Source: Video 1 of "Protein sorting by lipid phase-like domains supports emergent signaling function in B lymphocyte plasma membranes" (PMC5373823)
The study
The authors use two-color super-resolution localization microscopy on mouse B cells to ask how membrane lipids and proteins are arranged around the B cell receptor (BCR), and how this relates to signaling.

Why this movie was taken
It is one of three live-cell movies pairing BCR with a second protein. A live CH27 mouse B lymphoma cell is imaged by TIRF at the surface facing the glass. Magenta: endogenous BCR, labeled with an anti-IgM Fab fragment carrying biotin and silicon rhodamine dye. Green: PM, a short lipid-anchored (palmitoyl and myristoyl) inner-leaflet peptide fused to mEos3.2, used as a marker of ordered membrane. Streptavidin is added at time 0 to crosslink BCR. Each image is rebuilt from single-molecule positions in 100 camera frames (about 2 s); one molecule can be localized many times, and only some of the molecules present are detected. The printed clock runs from -2.17 to 7.65 min over 199 images (about 3 s apart on average). Scale bar 5 µm.

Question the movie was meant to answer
How are BCR and PM distributed over the cell surface, and does either distribution change after the crosslinker is added?

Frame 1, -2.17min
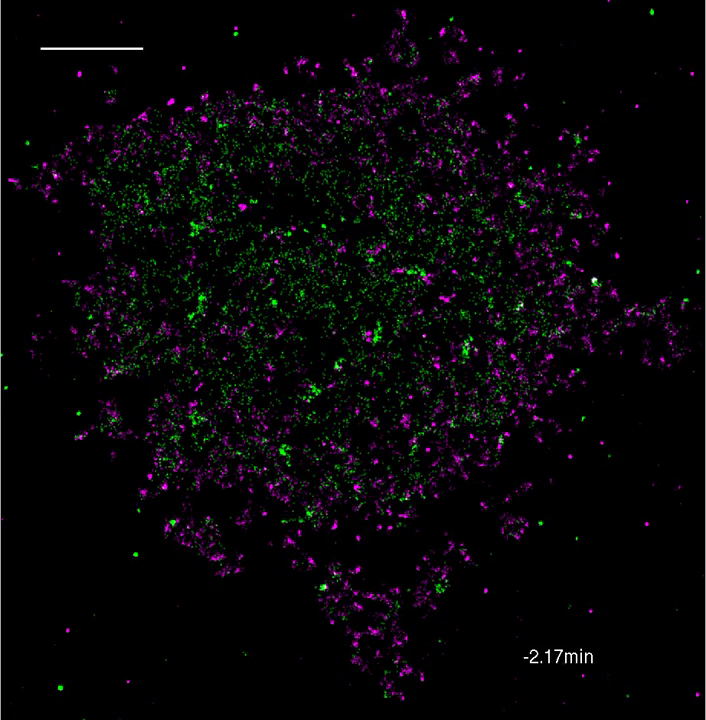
This B cell, spread on glass, carries its antigen sensor, the IgM BCR, across the plasma membrane. When BCRs are crosslinked, Src-family kinases such as Lyn, which is anchored to the inner leaflet by palmitoyl and myristoyl chains, phosphorylate the receptor's signaling tails, while phosphatases oppose them. PM carries the same kind of lipid anchor without a kinase domain, so it reports where the membrane itself favors ordered-phase components. Streptavidin will soon bridge the biotinylated Fabs, testing whether clustered BCR reorganizes the membrane beneath it.

For now the receptors are not crosslinked. BCR is spread over the whole adherent surface as single points and small clumps, denser toward the margin and in the thin protrusions and separate contact patches beyond it. Some clumps may be one slow receptor localized repeatedly rather than true oligomers. PM forms a fine scatter that is richest in the cell's interior, as expected of a mobile peptide, plus several compact patches up to about a micron long. These are possibly membrane folds or vesicles near the glass. A few patches adjoin or partly overlap BCR, but most BCR clumps show no obvious PM enrichment. The sparse gaps could be membrane lifted from the glass or simply undersampled.

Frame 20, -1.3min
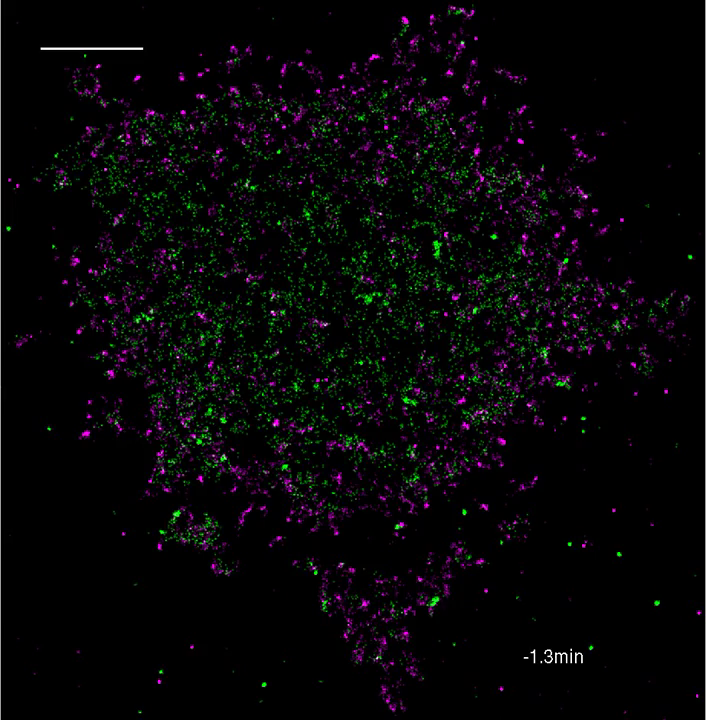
Before the crosslinker, the membrane is in a dynamic steady state: individual molecules turn over while the overall pattern holds. BCR stays spread as points and small clumps, sparsest in the centre and denser toward the margin and in the protrusions, and the clumps neither grow nor merge. Only about a fifth of BCR spots are found in the same place in the next image, as expected if receptors diffuse and different ones are sampled each time.

The bright PM patches do not persist in place either, which weakens my earlier suggestion of folds or vesicles. Many are more likely single, long-lived mEos3.2 molecules localized repeatedly as they wander during one 2 s image, although brief membrane structures remain possible. BCR and PM overlap only occasionally, with no lasting PM enrichment at BCR.

The PM gaps are redrawn almost completely from one image to the next, and BCR is as common inside them as elsewhere. They are therefore best explained by which PM molecules happened to be detected; membrane lifted off the glass should hide both proteins. The margin remodels modestly: PM begins to fill a lobe beyond one upper corner that at first held only BCR, while the large protrusion persists. This sets the background fluctuation against which any streptavidin effect must be judged.

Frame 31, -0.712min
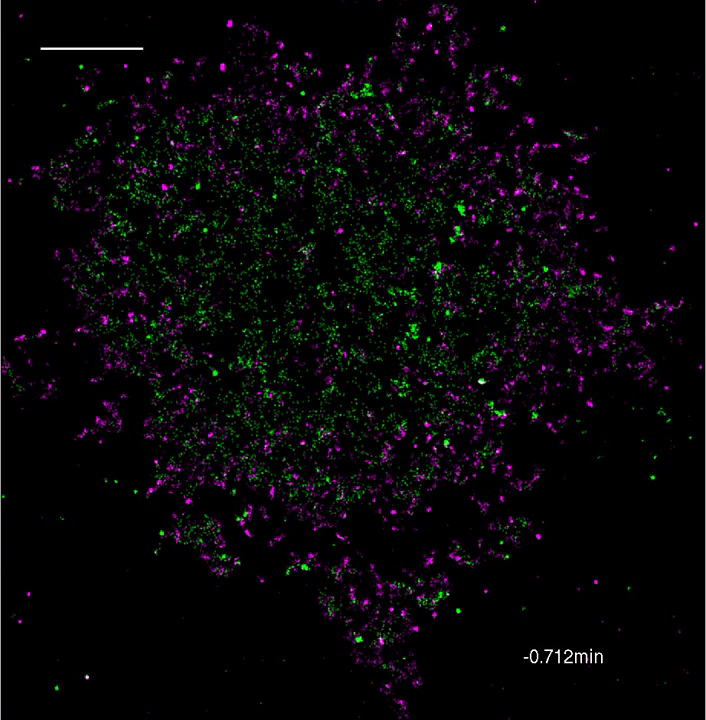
The resting membrane holds its steady state: BCR and PM molecules keep exchanging places, and neither protein rearranges progressively. BCR remains as points and small clumps, denser toward the margin and in the protrusions than in the PM-rich interior. PM still overlaps it only occasionally. With no crosslinker, nothing is yet holding receptors together.

The cell's edge is more active. A scattered BCR-bearing contact has extended beyond one flank where only a small spot was before, PM keeps filling the upper corner lobe, and small patches outside the body look better connected, while the large protrusion persists. This is probably actin-driven probing of the glass. PM gaps in the interior come and go within seconds without BCR being any rarer inside them, which again points to sparse sampling rather than membrane lifting.

One earlier reading needs softening: bright PM patches recur within a roughly 3 µm interior neighborhood, shifting shape and position. Isolated patches may still be single molecules, but this cluster could be mobile vesicles or folds beneath the contact.

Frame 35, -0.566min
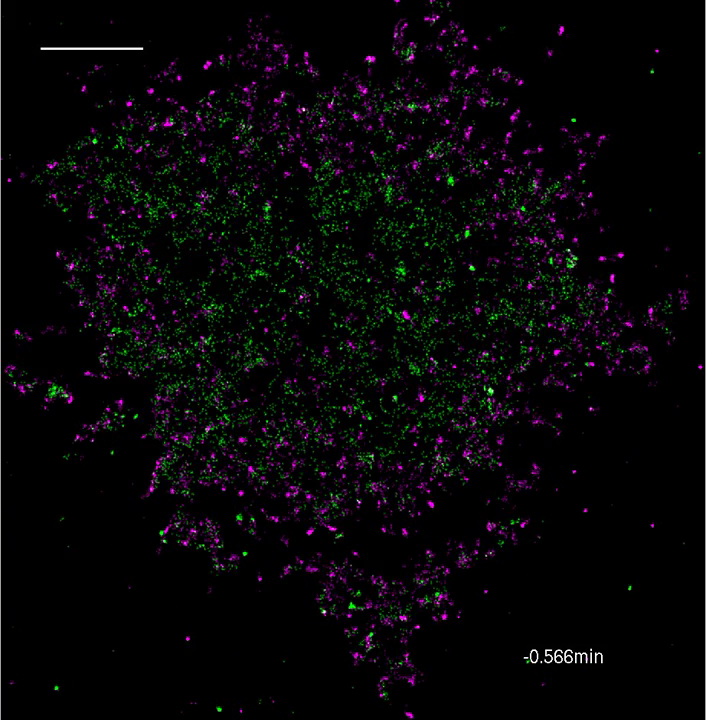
The resting B cell remains in its steady state, with receptors and lipid-anchored peptides mixing but nothing accumulating. BCR clumps are no larger and still favor the margin and protrusions, while PM fills the interior and meets BCR only occasionally. Uncrosslinked receptors therefore show no sign of drawing ordered-membrane components to themselves.

The interior neighborhood of bright PM patches has thinned to a few smaller spots in about 9 s, after its patches changed shape and place from image to image, one briefly forming a streak. This weakens the case for a stable cluster of vesicles or folds; slow single molecules tracing their own paths, or short-lived membrane structures, fit better.

PM now also forms a patch in the BCR-bearing contact beyond one flank, which has become narrower. PM can evidently occupy these outlying contacts, so its interior bias is not exclusion from them. Interior gaps keep shifting, and the large protrusion persists.

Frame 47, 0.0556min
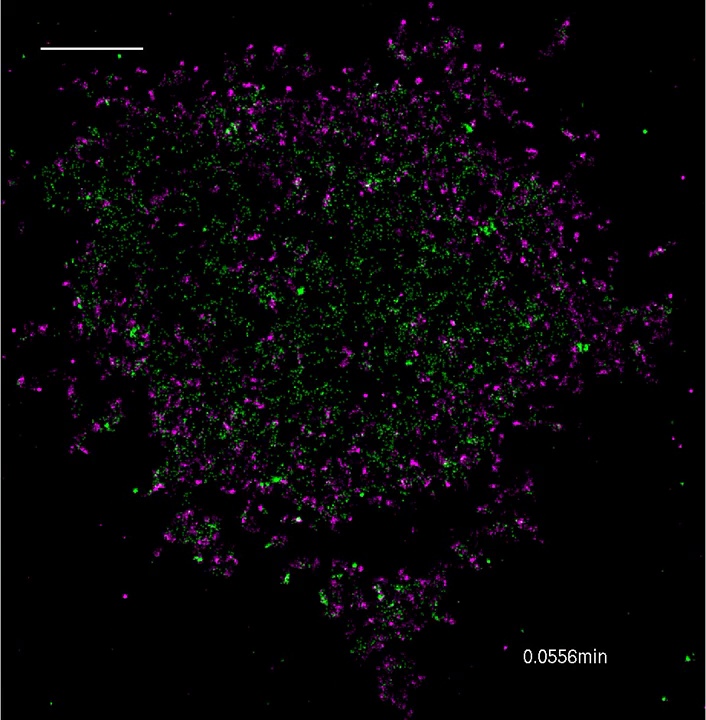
Streptavidin has been in the dish for only about 3 s, so it has probably just begun to reach the biotinylated Fabs, and mixing and diffusion into the narrow cleft between cell and glass could delay it there. BCR still covers the contact as points and small clumps, densest toward the margin and in the protrusions. The interior holds somewhat more compact BCR clumps than just before addition. That could be the first bridging and slowing of receptors, but one image cannot separate it from the earlier turnover.

PM shows no accumulation at BCR: a few interior spots overlap, as they did at rest, while its bright patches again appear at new places. Its interior scatter is a little sparser, a thinning that began before addition and so more likely reflects fewer mEos3.2 molecules being detected than a response.

The flank contact has lost its PM patch and retains only scattered BCR, so that PM enrichment was transient. The large protrusion persists.

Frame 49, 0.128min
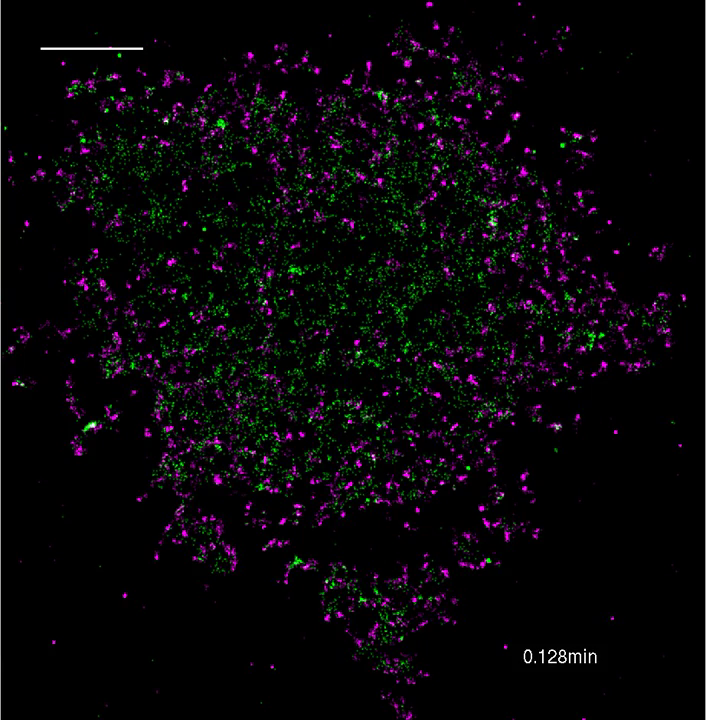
BCR detection changes first. About 8 s after addition, the BCR signal has risen by nearly a fifth in some 4 s, and brighter, more compact-looking spots stand out from the dim haze of scattered points in the margin and outlying contacts as well as the interior. This is broader than the usual reshuffling, so streptavidin has probably begun to act on the labelled receptors. It is not yet evidence of slowing: the clouds of localizations left by single receptors are no narrower than at rest, and only about a fifth of the spots hold their site into the next image, as before. The simplest reading is that each dye is being localized more often, perhaps because streptavidin binding or the added solution alters its blinking. Tetravalent streptavidin can bridge nearby biotinylated Fabs, and in CH27 cells labelled in a similar way it markedly slows BCR [PMC4467025], but that slowing is not visible here.

PM has not followed. It remains a fine interior scatter with a few shifting patches. One bright patch overlaps BCR in a small outlying contact, but most BCR spots lack visible PM enrichment. Any weak recruitment would need averaging over many clusters to detect.

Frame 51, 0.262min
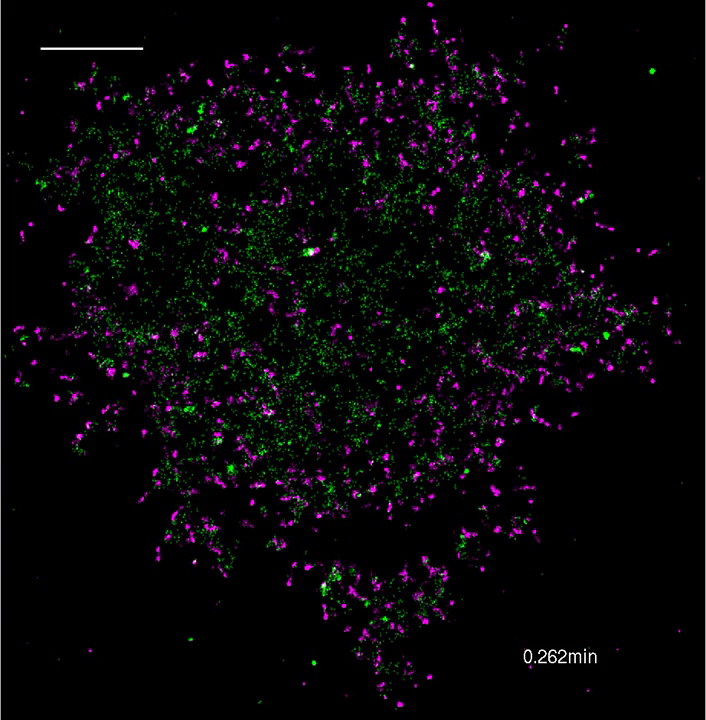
The BCR surge passes its peak. BCR signal was highest about 10 s after streptavidin, roughly a quarter above rest, and by 16 s it has fallen by a tenth. The receptors now lie in fewer, brighter spots with clearer space between them, across interior, margin and protrusion alike. This clearing cannot be credited to immobilization: interior BCR clouds are somewhat wider than at rest, and few spots keep their site between images, so the receptors still move. Dyes that stay lit longer, followed by loss of detectable dyes, would give fewer but brighter spots. Bridging is probably under way, but nothing merges into large caps.

PM keeps its fine interior scatter and is not redistributing to match BCR. Two bright interior patches now overlap BCR, but patches were already wandering within a micron or two of both sites, one of them free of BCR, so chance encounters remain likely. The PM-BCR overlap in the outlying contact has gone and its BCR strip has thinned, so that overlap was transient. The large protrusion persists.

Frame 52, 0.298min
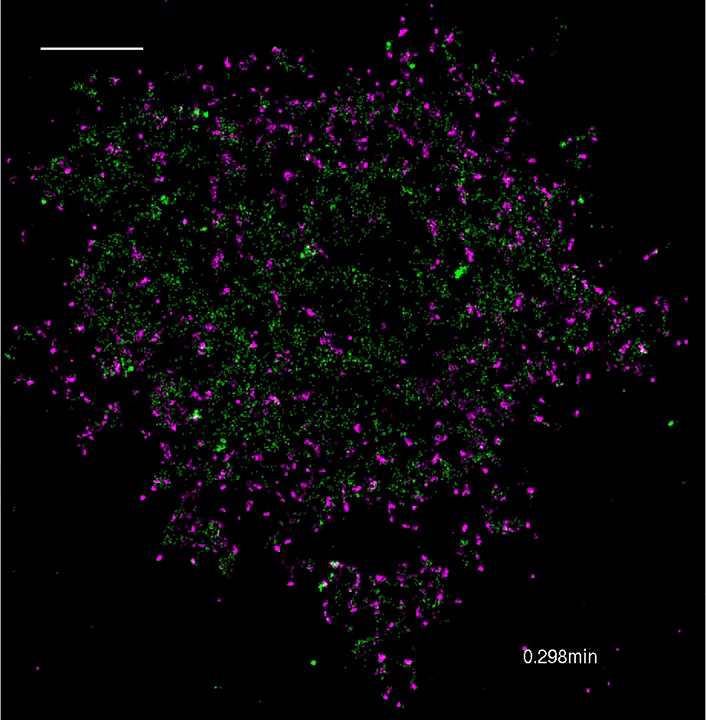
Over these roughly 2 s, BCR detections drop by another 6%, but crosslinking makes no visible further advance. BCR remains in discrete spots across interior, margin and protrusion, with no merging into larger clusters. Loose, diffuse BCR patches also persist, notably near the upper margin and at one lower flank, so most receptors are probably still mobile.

The two PM patches that overlapped BCR now behave differently. One stays at its site but is looser and only partly overlaps BCR. The other is gone from its site, and a bright PM patch lies about 1.4 µm away, beside a BCR spot but largely free of it. If that is the same molecule or structure, it is not held by BCR, which supports chance encounter over stable recruitment, though weak or brief attraction remains possible.

A PM gap has widened in the interior. Such gaps are redrawn every image or two and BCR is not rarer inside PM gaps in general, so this one probably reflects which PM molecules were detected rather than a change in the membrane.

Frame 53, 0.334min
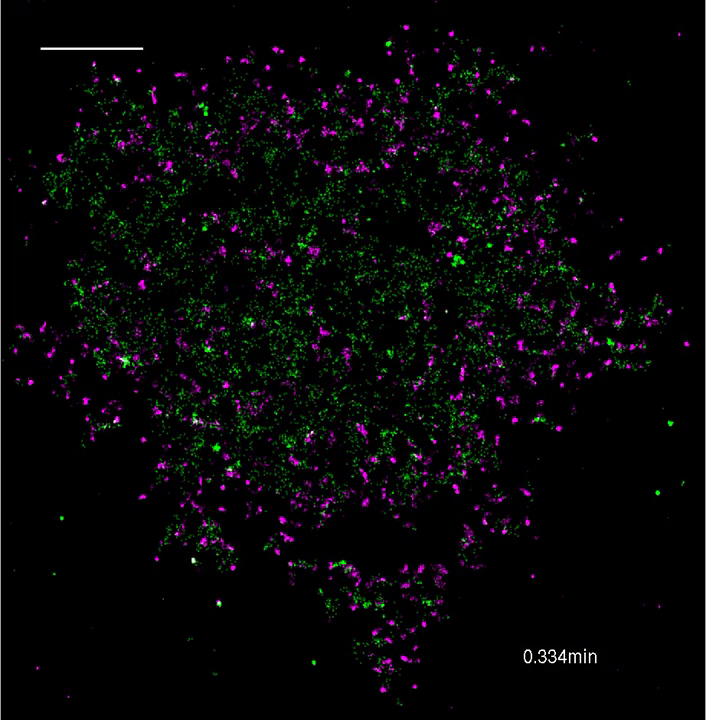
About 20 s after streptavidin, the main change is that BCR is being lost from detection: another tenth of the signal has gone in about 2 s. The remaining receptors stay in discrete spots from interior to protrusion, without merging into caps. Most spots cannot be matched to a predecessor about 2 s earlier, no more than at rest, so most receptors are probably still mobile or newly sampled. One interior spot does hold its site, as a slowed complex would, but a single match is weak evidence. Loose BCR persists near the upper margin and has thinned at the lower flank.

PM still does not follow BCR, and its own detections are steady. The looser PM patch remains near its site, now beside a BCR spot rather than overlapping it. The patch that seemed to have moved reappears about 0.6 µm away, again next to BCR but mostly separate. Both fit slow wandering better than capture.

PM has refilled much of the widened interior gap, while another gap has opened toward the upper left. Reversal within a single image fits uneven sampling of moving PM molecules rather than a crosslinking response.

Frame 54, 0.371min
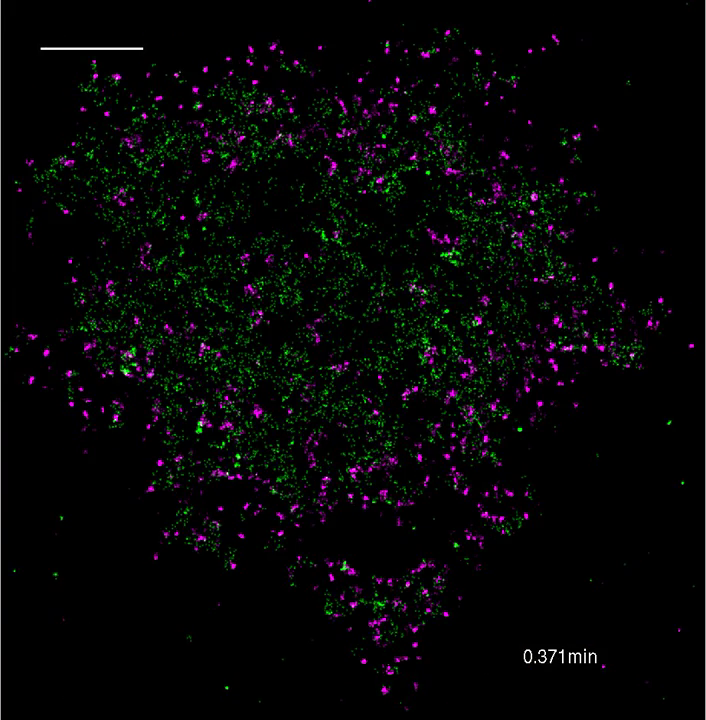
Streptavidin has not yet locked most BCR in place, but BCR keeps disappearing from detection, by another tenth over these 2 s. Receptors remain small and separate from margin to protrusion, with none merging. Several interior BCR clumps look looser or strung out, and interior clouds as a whole are wider than at rest, so many receptors still move within a single image. Diffuse BCR persists near the upper margin. The fall in detections, while PM holds steady, is specific to the labelled receptor and precedes any clear arrest; bleaching or altered blinking of its dye is likelier than removal of so many receptors within seconds.

PM still shows no general capture by BCR. One bright interior PM patch has loosened and shifted by less than half a micron. It touches an adjacent BCR string at its edge but stays mostly separate, as expected of slow wandering beside receptors. A slight overlap also appears at a loose BCR clump nearby, no more than the chance encounters seen at rest.

The upper-left interior gap has become clearer in PM, still within the range that sparse sampling produces.

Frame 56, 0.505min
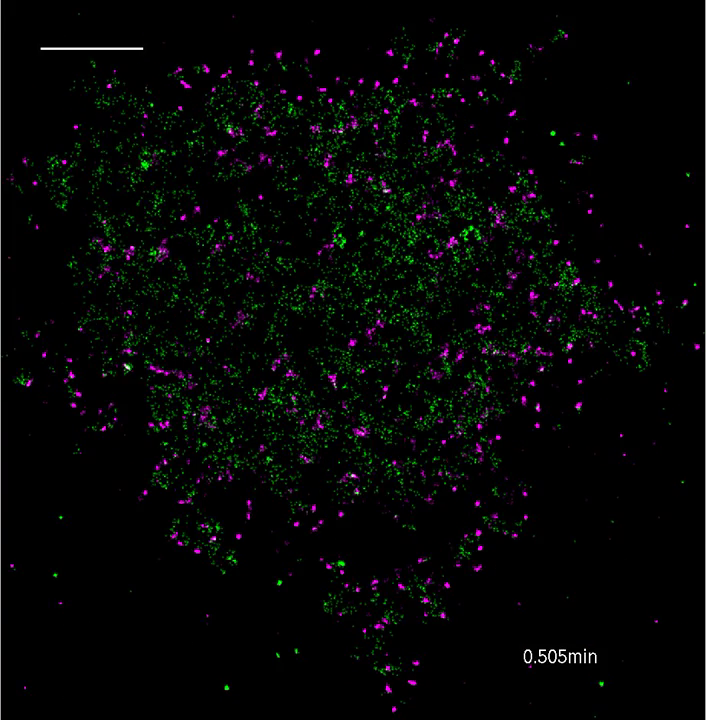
About 30 s after streptavidin, BCR has lost nearly half of its peak signal and a third of its resting signal, without any large-scale clustering. BCR is sparser almost everywhere, notably beside the large protrusion, and this loss, more than tightening, makes the margin spots stand alone and thins the upper-margin haze. A first hint of slowing appears at the margin, where about 30% of spots hold their site over 2 s compared with about 20% at rest. In the interior, clumps are still strung out and site-holding has not risen, so those receptors remain mobile.

PM still spreads without gathering at most BCR spots. The two bright interior PM patches recur close to their earlier sites, one over a micron away. Each lies beside BCR without merging with it. If they are the same patches, this persistence makes single molecules a less secure explanation; small mobile vesicles or folds become plausible again.

One loose PM patch near the left flank tightened and now overlaps BCR at essentially the same site for about 6 s. That could be local retention, but one case does not show general recruitment. PM has refilled part of the upper interior gap, as continual resampling would do.

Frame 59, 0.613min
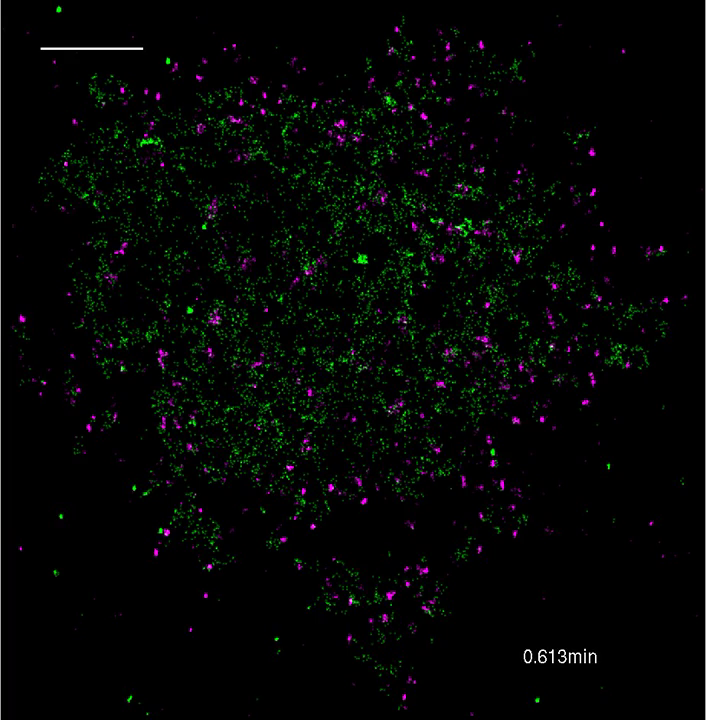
BCR is now being arrested, beginning at the cell margin. About 37 s after streptavidin, close to half of the marginal BCR spots reappear within about 0.1 µm in the next image, up from a fifth at rest, and their localization clouds have tightened. Farther in, fewer than a quarter hold their site and clumps stay loose. Streptavidin probably reaches the receptors at the open edge first and is captured there before it penetrates the narrow cleft; differences in receptor density or anchoring could also contribute. BCR detections have fallen by another fifth, so selective loss of mobile receptors could exaggerate the arrest. No cap forms.

PM continues to move independently of most BCR. The central PM patch held its place for about 2 s, then loosened and re-formed as a compact patch about 1.4 µm away, free of BCR. The patch nearer the right flank stayed within about 1 µm while alternating between compact and loose, and now partly meets BCR. Single PM molecules or small structures switching between confined and freer motion could explain both.

At the left flank, the PM-BCR overlap lasted several more seconds, but now only a small PM spot remains. Any retention there was short-lived, or its BCR is no longer being detected.

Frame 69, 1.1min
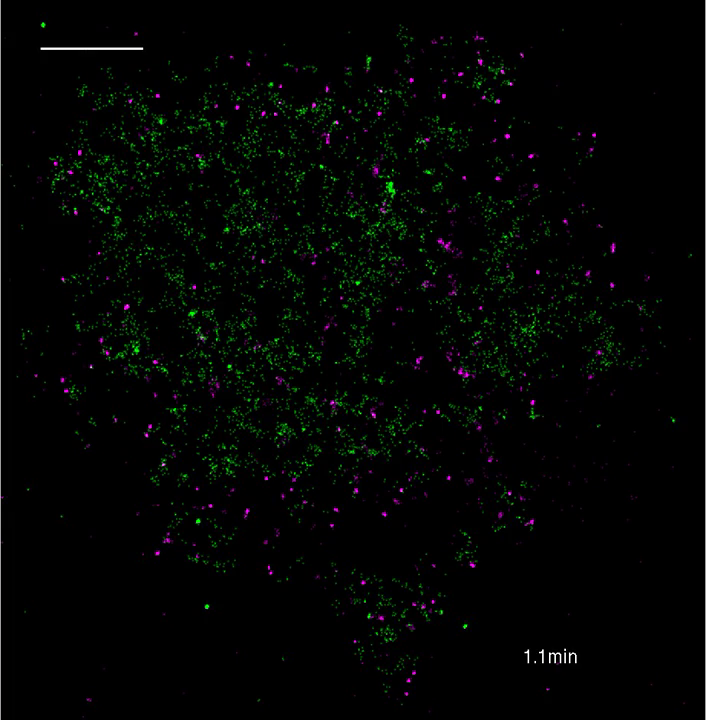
BCR arrest spreads inward from the margin. By about 66 s after streptavidin, more than half of the marginal BCR spots hold their site between images, and the zone 2 to 5 µm inside, where few did half a minute ago, is approaching that level. Receptors near the centre still rarely stay put. The arrested spots remain small and separate, with no large clusters. BCR detections have dropped to about a third of the resting level. The sharpest single step, near 0.85 min, hit BCR and PM together, so part of the decline is a change in detection affecting both labels. A loose BCR clump right of the centre stays within about a micron for some 14 s, as slowed receptors might. PM overlaps it midway, but is gone now while BCR remains, arguing against stable recruitment.

The central PM patch lingers for about 15 s, then a patch appears higher up, ending nearly 4 µm away beside BCR. Its right-flank counterpart drifts about 3 µm and vanishes within the last 4 s. If these are the same patches throughout, such persistence makes single mEos3.2 molecules less likely than small mobile vesicles or folds, but the central one is briefly lost, so its identity is uncertain.

PM gaps open and refill, now right of the centre; with fewer PM molecules detected, such gaps look larger.

